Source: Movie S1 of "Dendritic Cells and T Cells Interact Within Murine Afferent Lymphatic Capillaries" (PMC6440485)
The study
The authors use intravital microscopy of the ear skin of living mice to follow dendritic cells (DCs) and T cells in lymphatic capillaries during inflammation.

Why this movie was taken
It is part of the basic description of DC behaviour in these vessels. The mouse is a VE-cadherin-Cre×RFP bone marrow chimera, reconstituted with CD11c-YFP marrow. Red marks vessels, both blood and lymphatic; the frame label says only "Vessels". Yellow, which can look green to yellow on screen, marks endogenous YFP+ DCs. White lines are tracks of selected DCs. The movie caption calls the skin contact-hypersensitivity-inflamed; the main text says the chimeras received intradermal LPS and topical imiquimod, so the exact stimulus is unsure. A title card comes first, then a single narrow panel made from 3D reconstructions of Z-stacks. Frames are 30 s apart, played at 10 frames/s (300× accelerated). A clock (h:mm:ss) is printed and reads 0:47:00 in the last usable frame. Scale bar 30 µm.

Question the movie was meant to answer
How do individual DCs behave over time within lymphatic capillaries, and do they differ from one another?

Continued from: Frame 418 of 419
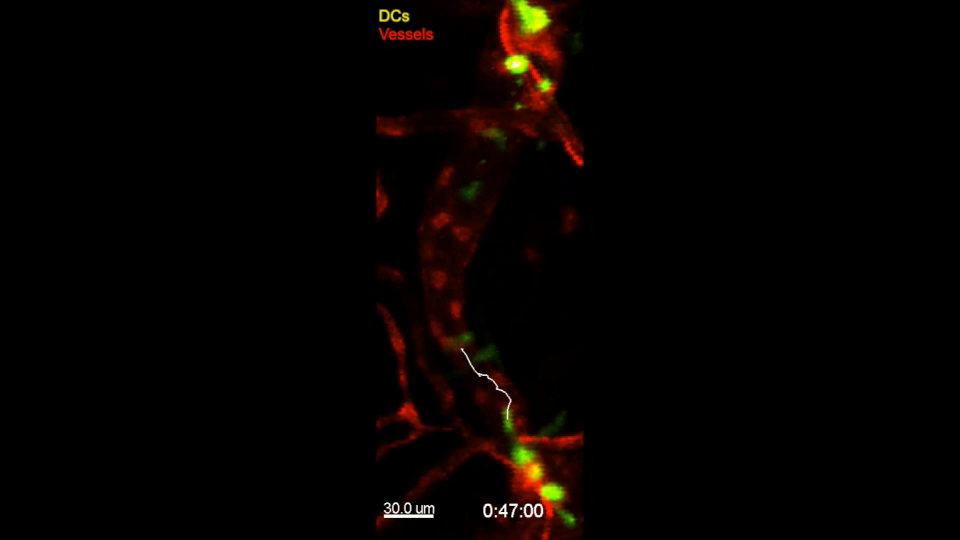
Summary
In inflamed skin, DCs enter lymphatic capillaries on their way to the lymph node. In other work they crawl there at about 6-8 µm/min, guided by endothelial CCL21 and adhesion, and often change direction (PMC6426755). Here, one YFP-positive DC shuttles along a capillary whose RFP-marked walls contain its path. It travels about 80 µm in the first 9 min, lingers from 0:10:30 to 0:13:30, and retraces about 25 µm by 0:18:00. By 0:19:00 it has turned forward again, sheds a small fragment, and advances in bouts to 0:30:00. It then stalls at a narrow part of the vessel until about 0:36:00, backing up about 8 µm and returning while its front keeps changing shape. From 0:37:30 it stretches toward a blood-vessel crossing, and by 0:47:00 its rear has emptied as the front swells. Reversals and front-first stretching favour active, repolarising migration over passive transport. A second DC, labelled "probing", stays within about 10 µm of its starting place, with one slow excursion and quick return. A large neighbour migrates into view from about 0:11:00, settles by about 0:16:00 and then remains.

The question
The movie answers the question partly. It clearly shows that individual DCs differ: one patrols, with two full reversals, a brief retreat and pauses, while the other holds its place for 47 min. The full reversals appear between frames 190 and 298, the stall and retreat by frame 352, and the holding cell in every tissue frame from 77 to 418. The patrolling cell's path supports an intraluminal position; the holding cell's position is uncertain in this projection. Its "probing" is only partly visible, as small excursions about one place, because no dendrites are resolved. Moving and pausing alternate within the patrolling cell, and the neighbour moves in before settling, so these are probably states a cell can change between. So few cells in one vessel cannot show how common each behaviour is, whether a long-held cell resumes migration, or what causes either.

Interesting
1. The patrolling DC paused twice within several micrometres of the same site (about 0:10:30-0:13:30 and 0:22:30-0:24:00). An endothelial patch rich in chemokine or adhesion molecules could hold passing cells. Confidence is low, with two visits by one cell. Mapping the pauses of many DCs against CCL21 and ICAM-1 staining would test this.

2. The DC stalled where the vessel is narrowest, then stretched through a thin waist before its rear emptied forward (0:37:30-0:47:00). Rear contraction may drive a stiff nucleus through a tight spot, possibly where the blood vessel crosses. I am fairly sure of the shape change, because the front gained signal as the rear lost it, but not of its cause. Nuclear labelling, lumen imaging and ROCK inhibition would help.

3. The large cell near the probing DC moved in from about 0:11:00, stayed for half an hour, and at the end sent a process back toward where it entered. Holding cells may gather at a shared niche or contact each other, and may later leave again. Confidence is low, because its depth is unknown and part of its path is out of view. Resliced Z-stacks with LYVE-1 labelling and longer imaging could tell.

